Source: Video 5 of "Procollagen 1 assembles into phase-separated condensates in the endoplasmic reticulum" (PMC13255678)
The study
The authors use LX-2 cells, an immortalised human hepatic stellate cell line, to study how procollagen I is organised inside the endoplasmic reticulum, how it is handled when collagen synthesis is high, and how it leaves for secretion.

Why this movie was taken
Procollagen can be degraded by lysosomes, so the authors filmed both together. The live cells stably express the collagen chain Col1A1 tagged with mNeonGreen (green) from a doxycycline-inducible promoter. LysoTracker Red (shown magenta) labels lysosomes and Hoechst (blue) labels nuclei. It is a single merged panel of time-lapse confocal images; the methods describe live imaging on a spinning disk confocal at 37°C. Frames are 1 s apart, and the printed clock runs from 00:00 to 02:24 (min:s). Scale bar 10 µm. Whether TGF-β was also added, and whether frames are single planes or projections, is not stated for this movie.

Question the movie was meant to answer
Where are the green procollagen I signal and the magenta lysosomes relative to each other, and does this change over time?

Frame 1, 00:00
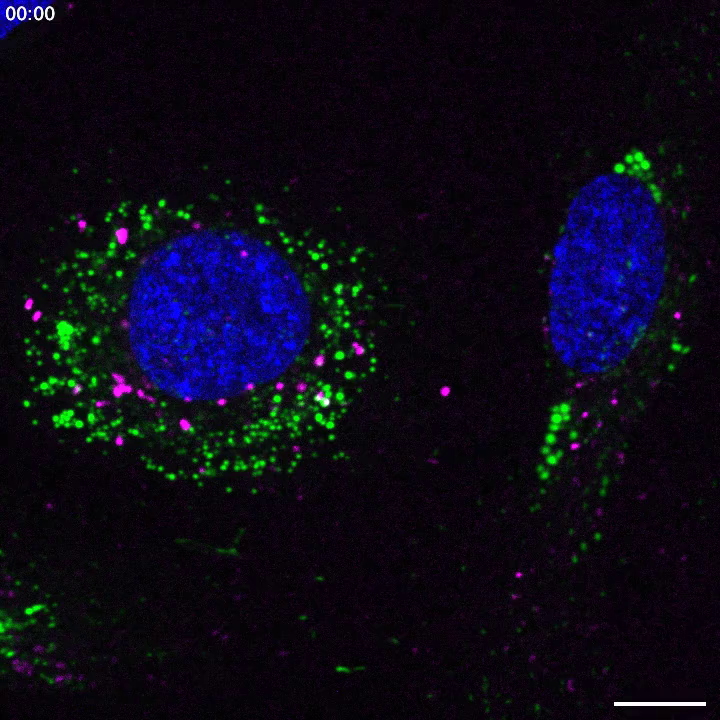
Hepatic stellate cells make the liver's scar collagen. In the ER, two Col1A1 chains and one Col1A2 chain fold into a rigid procollagen I trimer roughly 300 nm long, helped by prolyl hydroxylases and the chaperone HSP47. Other work shows that folded trimers leave through ER exit sites toward the Golgi, while misfolded or surplus procollagen can reach lysosomes by ER-phagy or related routes. Doxycycline-driven Col1A1-mNeonGreen adds to this load, and LysoTracker, which accumulates in acidic compartments, tests whether the tagged procollagen is already in lysosomes.

At the start, the rounder cell holds its procollagen in hundreds of discrete, mostly round puncta, up to about 1 µm across, packed around the nucleus with only faint diffuse signal between them. Its neighbour concentrates larger puncta in clusters near the two nuclear poles. Such foci are probably procollagen concentrated within the ER, but without an ER marker, post-ER carriers remain possible.

Lysosomes are fewer and intermingle with the puncta, yet most are separate from them. A few sites, notably beside the rounder cell's nucleus, carry both signals, which could mean delivery, contact or chance overlap. Since acidity partly quenches mNeonGreen, procollagen inside lysosomes may be under-reported. Motion over the coming seconds should help separate these possibilities.

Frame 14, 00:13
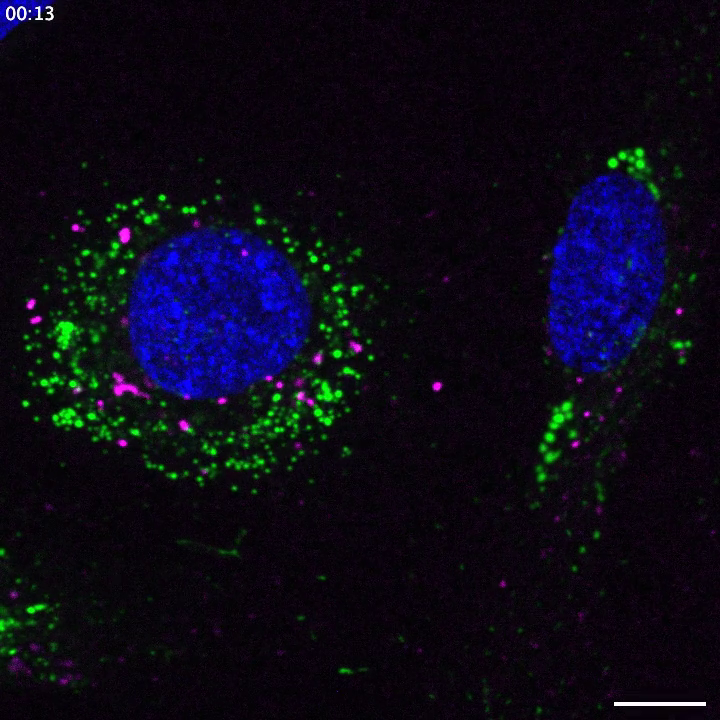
Over these 13 s the lysosomes and procollagen behave largely as separate populations. The most informative site is the double-labelled cluster beside the rounder cell's nucleus, where two lysosomes coincide with bright procollagen until about 00:07. Around 00:08 the procollagen focus on one of them steps about 0.4 µm away without dimming while its lysosome stays in place. Both lysosomes then move off, and by 00:13 they lie 1.5-2 µm to the nuclear side. The cluster's procollagen has faded only about as much as nearby foci. This favours transient contact or overlap: quenching or digestion would dim the focus in place, not leave it bright beside the lysosome. A lysosome just above still carries a mixed signal, so it may hold some procollagen.

Most procollagen puncta only jostle and largely keep their neighbours, as expected for material held in a crowded, slowly shifting ER, although tethered carriers could look similar. The isolated lysosome between the cells moves about 1 µm, probably by motors on microtubules. No general gain of LysoTracker signal by the puncta is evident.

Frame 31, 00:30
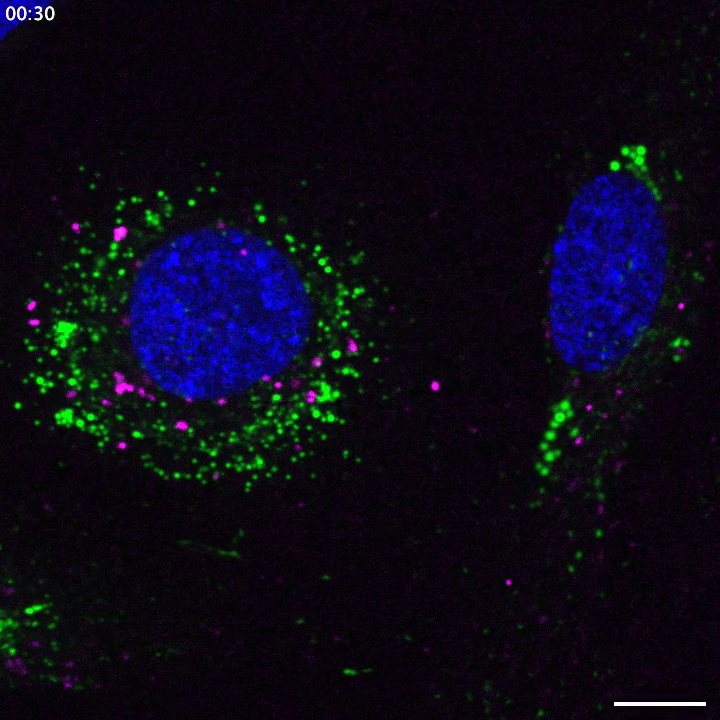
Lysosomes keep meeting procollagen foci without visibly consuming them. Beside the rounder cell's nucleus, one of the two lysosomes that had pulled away overlaps procollagen signal again around 00:15-00:16. Both then shift nearly 2 µm back toward the bright cluster, and by 00:30 they abut it with little signal shared. The cluster stays bright, which strengthens the case for repeated contact or crowding over bulk uptake, although small transfers would be missed.

The lysosome just above this cluster keeps a mixed signal through the interval, making it a better candidate for one carrying procollagen; a closely docked punctum would look the same. A double-labelled spot on the opposite side of the nucleus loses its procollagen signal, so that overlap was probably transient.

The perinuclear lysosome group, whose beads had briefly lined up with its largest body, separates again into a compact body and separate puncta. They were distinct at the start of the movie too, so neighbours parting explains this better than fission. The isolated lysosome now barely moves, consistent with stop-and-go transport. Most procollagen puncta still only jostle, with modest local regrouping.

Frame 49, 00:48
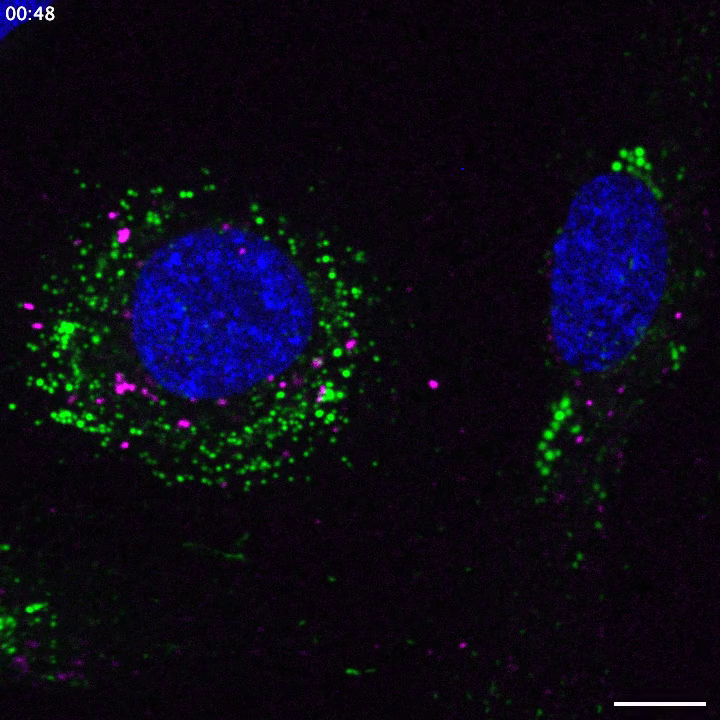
The lysosomes' closest approach to procollagen since the opening seconds still ends with the procollagen in place. At the bright cluster beside the rounder cell's nucleus, the two signals coincide in an intense spot at about 00:36. By 00:42 most of the LysoTracker signal is back along the cluster's nuclear edge, part of it still mixed, while the cluster remains bright. Close docking or overlap in depth explains this best, though slight uptake is possible. The lysosome just above keeps its mixed signal, so it remains the better candidate for carrying cargo.

Lysosomes clearly outrun the procollagen. A small one travels nearly 5 µm to a larger lysosome by 00:39 and stays within about 1-2 µm without merging. The isolated lysosome runs about 2 µm toward the rounder cell by 00:37, then back by 00:44. Another, far from both nuclei, covers roughly 8 µm in bursts: it jumps at 00:32, pauses until about 00:40, then runs again, reaching about 2.7 µm/s in its fastest seconds. Bursts and reversals fit opposing motors on microtubules, as known for lysosomes [PMC9452499]. Most procollagen foci only shift locally, consistent with ER retention.

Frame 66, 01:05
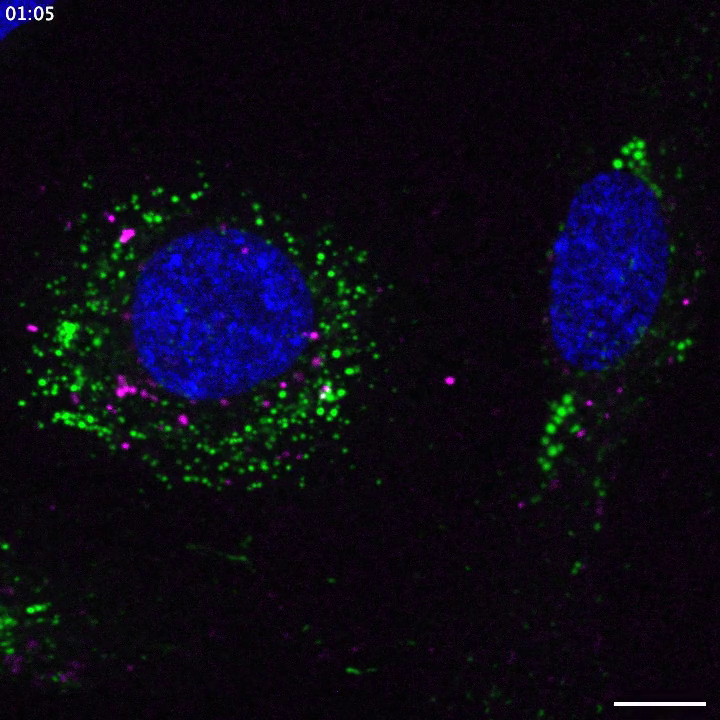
A lysosome makes the longest run yet, and it is a reversal. The one that had travelled about 8 µm outward rests until about 00:57, then races back along much the same path and beyond it. It covers nearly 16 µm in 5 s, about 3 µm/s, and stops around 01:02 about 2 µm from the neighbour's lower procollagen foci without gaining their signal. A switch between opposing motors on one microtubule track would explain it. The isolated lysosome between the cells also reverses, stepping about 1.4 µm toward the rounder cell at 00:50, then about 3 µm back between 00:54 and 00:58. A lysosome in the rounder cell's outer region moves about 4 µm inward to the nuclear edge, mostly after 00:54, passing procollagen foci without visibly acquiring their signal.

The best candidate for a cargo-carrying lysosome, above the bright cluster, loses most of its procollagen signal from about 00:56 while its LysoTracker falls only slightly. A docked punctum probably parted from it, although acid quenching or degradation could look the same. In the cluster below, overlap grows instead, to a strongly double-labelled spot by 01:05, but neighbouring procollagen foci remain. Most foci only jostle, as ER-held material should.

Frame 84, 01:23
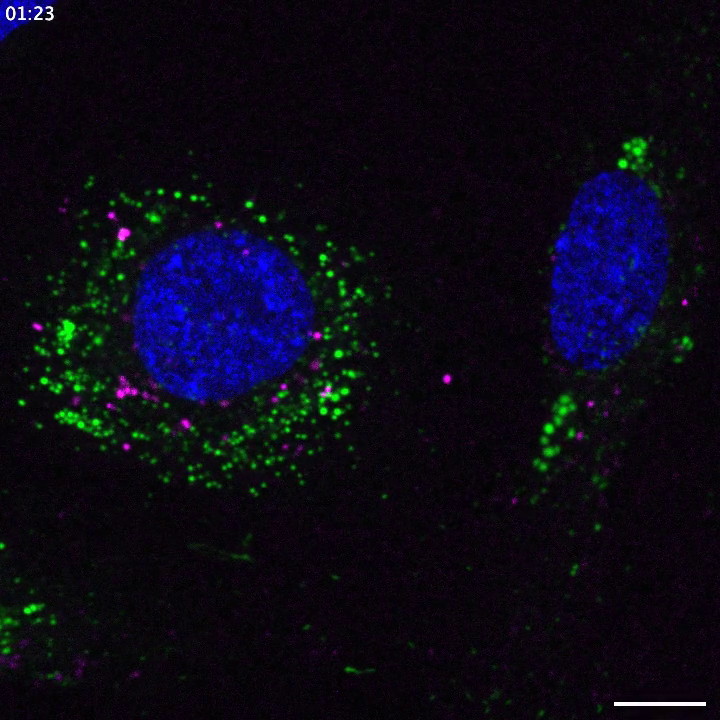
The strong lysosome-procollagen overlap loosens without clearing the procollagen foci around it. In the bright cluster beside the rounder cell's nucleus, the strongly double-labelled spot persists until about 01:11-01:13. By about 01:16 it gives way to a more LysoTracker-dominated body against the procollagen puncta. The cluster's total procollagen signal does not fall as this happens, so a docked punctum shifting sideways or in depth explains the change better than digestion. Some overlap remains at 01:23, and a lysosome could still hold a little procollagen dimmed by acid. The lysosome just above does not regain its mixed signal, so it still offers no support for stable cargo.

Lysosomes also meet one another. The small lysosome that had joined the larger one on the opposite side of the nucleus wanders off, returns and touches or overlaps it at about 01:16-01:18, then is about 3 µm away by 01:22. Both stay distinct, so a brief contact fits better than full fusion. The isolated lysosome between the cells stays nearly in place. Procollagen foci jostle and regroup locally in both cells, and none visibly converts to LysoTracker-positive.

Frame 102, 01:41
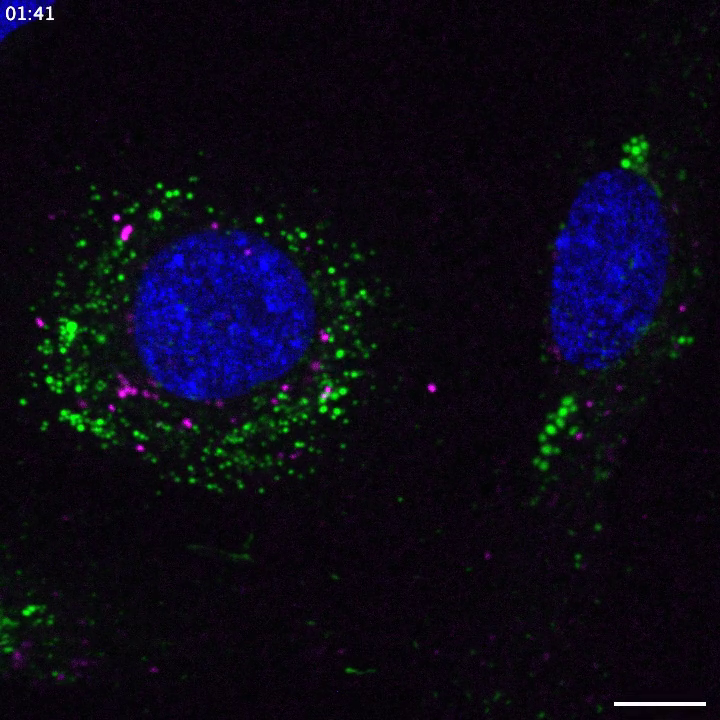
Lysosomes resume short bursts of travel while the closest procollagen contact persists without clearing its surroundings. The isolated lysosome between the cells stays paused until about 01:35, then moves nearly 2 µm toward the rounder cell within about a second and stops again. Another, at that cell's outer edge, shifts about 1.7 µm between 01:31 and 01:34. This start-stop pattern fits intermittent motor-driven transport.

In the bright cluster, the mixed body remains beside intact procollagen foci, as docking or a lysosome holding some procollagen would look. The large lysosome on the opposite side of the nucleus becomes elongated and two-lobed but shows no added procollagen signal.

Procollagen itself is remodelling. On that same side of the nucleus, an irregular clump of foci develops a smooth, round head with a tail by about 01:36, as coalescing liquid-like material would; in Video 1 of the same study, procollagen foci fuse and round up within tens of seconds. Foci shifting in depth could look similar. A spaced row above the nucleus also regroups into touching pairs between about 01:26 and 01:35, with no lysosome joining it. Larger clusters in the neighbour largely keep their arrangement.

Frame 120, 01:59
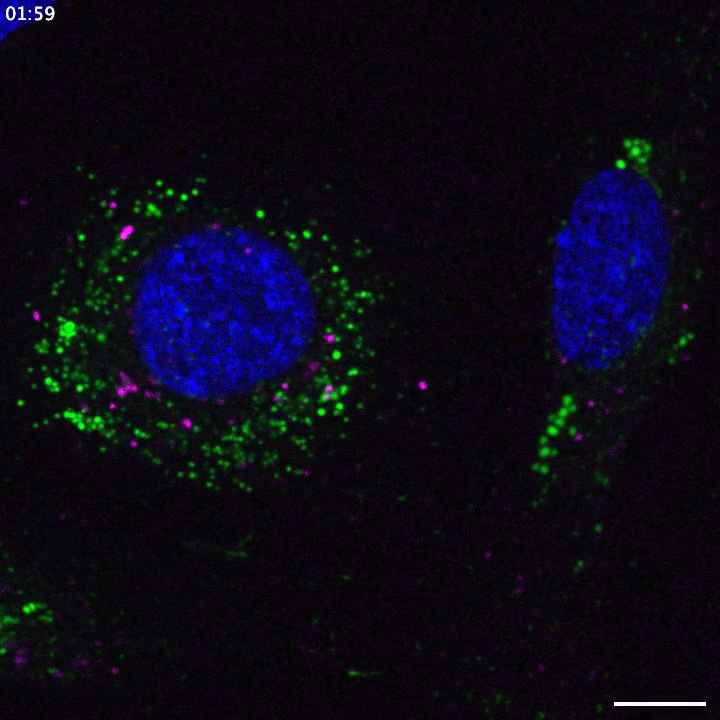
Lysosomes make brief contacts with one another as well as with procollagen, and the procollagen foci still stay in place. The small lysosome that had waited about 1 µm from the two-lobed one closes in again, touches or nearly touches it around 01:46-01:48, then withdraws to about 3 µm away by 01:59. This is their second such contact, and both bodies remain distinct. Transient exchange (kiss-and-run) is possible, and chance meetings of two neighbours are not excluded. Neither visibly gains procollagen.

The isolated lysosome between the cells holds still until about 01:51, steps roughly 1.7 µm toward the rounder cell by 01:53, then slips back slightly. Such a reversal could reflect opposing motors or a slack tether.

On the same side of the nucleus as the two-lobed lysosome, the procollagen clump tightens around its round head, now about 1.3 µm across, and its tail draws in beside it. This fits continued coalescence of liquid-like procollagen, with no lysosome involved.

In the bright cluster, the mixed body flickers in its balance of signals but persists among intact foci, so docking and limited uptake remain unresolved. The lysosome above it remains LysoTracker-dominated. Elsewhere procollagen foci mostly jostle.

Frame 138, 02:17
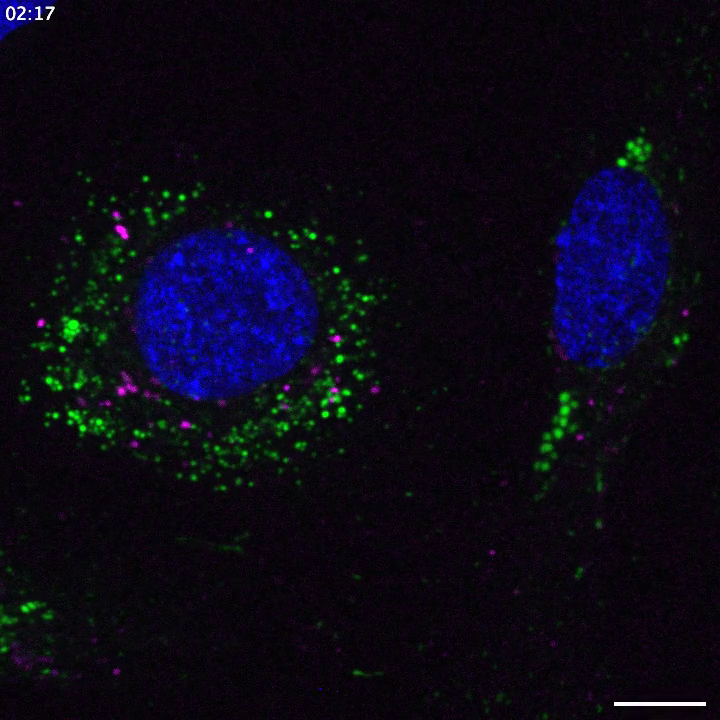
The isolated lysosome makes its longest run and ends at the edge of the rounder cell's procollagen field. It stays put until about 02:05, slips slightly away by 02:09, then covers about 5 µm toward the nucleus in the next 2 s, with over 3 µm in the fastest second. It slows sharply, and by 02:17 sits just beside the outermost procollagen foci without gaining their signal. Such a directed inward burst fits dynein on a microtubule, though it is faster than the roughly 1.2 µm/s mean measured for dynein-dynactin in HeLa cells [PMC13016606]. It suggests that this lysosome lies in the rounder cell's thin periphery.

The small lysosome that had withdrawn from the two-lobed one returns to within about 1 µm by 02:08-02:12 and stays near, but leaves a visible gap. Its repeated approaches make simple passing less likely; no fusion is visible.

In the bright cluster, the mixed body persists among intact procollagen foci, so docking versus limited uptake stays unresolved. A faint lysosome nearby, toward the nucleus, briefly shares procollagen signal at about 02:07-02:09 and then loses most of it. The other foci jostle as before, fitting procollagen retained outside acidic lysosomes.

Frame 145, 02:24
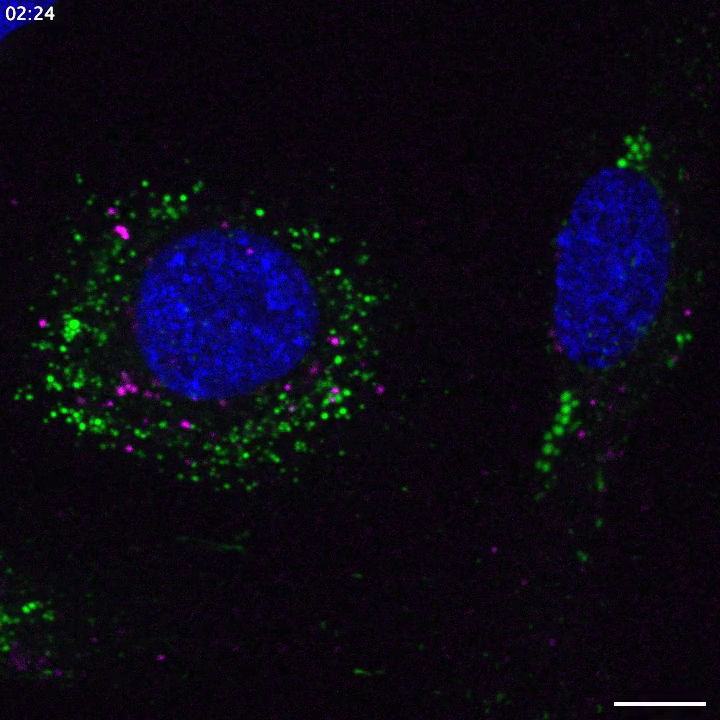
The procollagen and lysosome populations end the movie as they began, intermingled but mostly separate. Lysosomes only make short moves: the one that ran inward drifts back outward by about 0.6 µm and still has no procollagen signal, and the small partner of the two-lobed lysosome backs off again without visible fusion.

In the bright cluster, the mixed body persists among intact foci. The faint lysosome nearby, toward the nucleus, shifts by under 1 µm and shares procollagen signal briefly at 02:21 and again at 02:24, losing it in between. Signal that comes and goes like this suggests passing overlap rather than stable cargo, though the movie stops too soon to be sure.

A procollagen focus above the nucleus slides about 1 µm, while most others only jostle, fitting foci carried by a slowly shifting ER, though slow carriers remain possible.

Over 2 min 24 s, contacts recur but no cluster is visibly consumed. Most tagged procollagen is therefore probably outside acidic lysosomes, though slower degradation, or delivery hidden by acid quenching, is not excluded.

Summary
Hepatic stellate cells fold procollagen I in the ER before exporting it. In other work, misfolded procollagen is sent to lysosomes by ER-phagy [PMC6331724]. Here the cells hold tagged Col1A1 in discrete foci, probably within the ER although no ER marker confirms it, and these foci mostly jostle locally. One irregular clump in the rounder cell rounds up into a smooth body between about 01:30 and 02:00, without a lysosome.

Lysosomes move among them in bursts and reverse, probably driven by opposing motors on microtubules. One travels about 8 µm outward between 00:31 and 00:48, then returns and overshoots, covering nearly 16 µm in 5 s from 00:57. Another runs about 5 µm toward the nucleus at 02:09-02:11, stopping beside procollagen foci without gaining their signal.

Beside the rounder cell's nucleus, two lysosomes repeatedly meet one bright procollagen cluster. They overlap it at the start, and at 00:08 a procollagen focus steps off its lysosome undimmed. They abut the cluster again by 00:30, overlap strongly around 00:36 and 01:05-01:11, and leave a mixed body from about 01:16 to the end. The cluster remains throughout, which favours contact or docking over bulk uptake. A lysosome just above it loses its mixed signal from about 00:56, so stable cargo was not demonstrated there.

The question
Largely answered for this cell and time. Procollagen and lysosomes share the perinuclear cytoplasm but are mostly separate, at 00:00 and still at 02:24. At ten time points, no more than about 8% of lysosome area lay over bright procollagen, never more than expected from shifting the lysosomes 1-3 µm at random. Individual contacts change, as 00:13, 00:30, 01:05 and 01:23 show, but no progressive transfer into lysosomes is visible. The mixed bodies at 01:59 and 02:24 leave limited uptake possible.

The movie cannot exclude lysosomal degradation: it is short, overlap in depth can mimic uptake, and acid can dim mNeonGreen. Procollagen signal falls by more than a third alike in all three visible cells, so that fall is probably bleaching rather than degradation. Nor does absence of LysoTracker prove that a focus is in the ER.

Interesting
1. The two cells store procollagen differently: many dispersed small foci in the rounder cell, fewer and larger clustered ones in its neighbour. Touching foci in the neighbour remain distinct for the whole movie, yet the rounder cell's clump rounds up. In the same study's Video 1 such foci fuse and split, and in Video 2 one bleached focus recovers about a third of its signal in 2.5 min, so their contents are at least partly mobile. Separate ER membranes or differing viscosity might keep neighbours apart. ER-membrane labelling and photobleaching of touching pairs, in cells matched for expression, would test this.

2. Thin procollagen-positive threads, several micrometres long, persist away from both nuclei from 00:00 to 02:24. They could be secreted fibrils or ER in thin cell processes; a single 300 nm trimer is far too short. I am confident they exist, not what they are. Antibody staining without permeabilisation, plus ER and plasma-membrane markers, would distinguish these.

3. A small lysosome joins a larger one by 00:39 and then stays within about 4 µm of it, touching or nearly touching at 01:16-01:18 and 01:46-01:48 and approaching again at 02:08-02:12. Tethering or kiss-and-run exchange is possible, with low confidence; chance remains plausible. Fast volumetric imaging with separately loaded, pH-resistant dextrans could reveal content exchange.

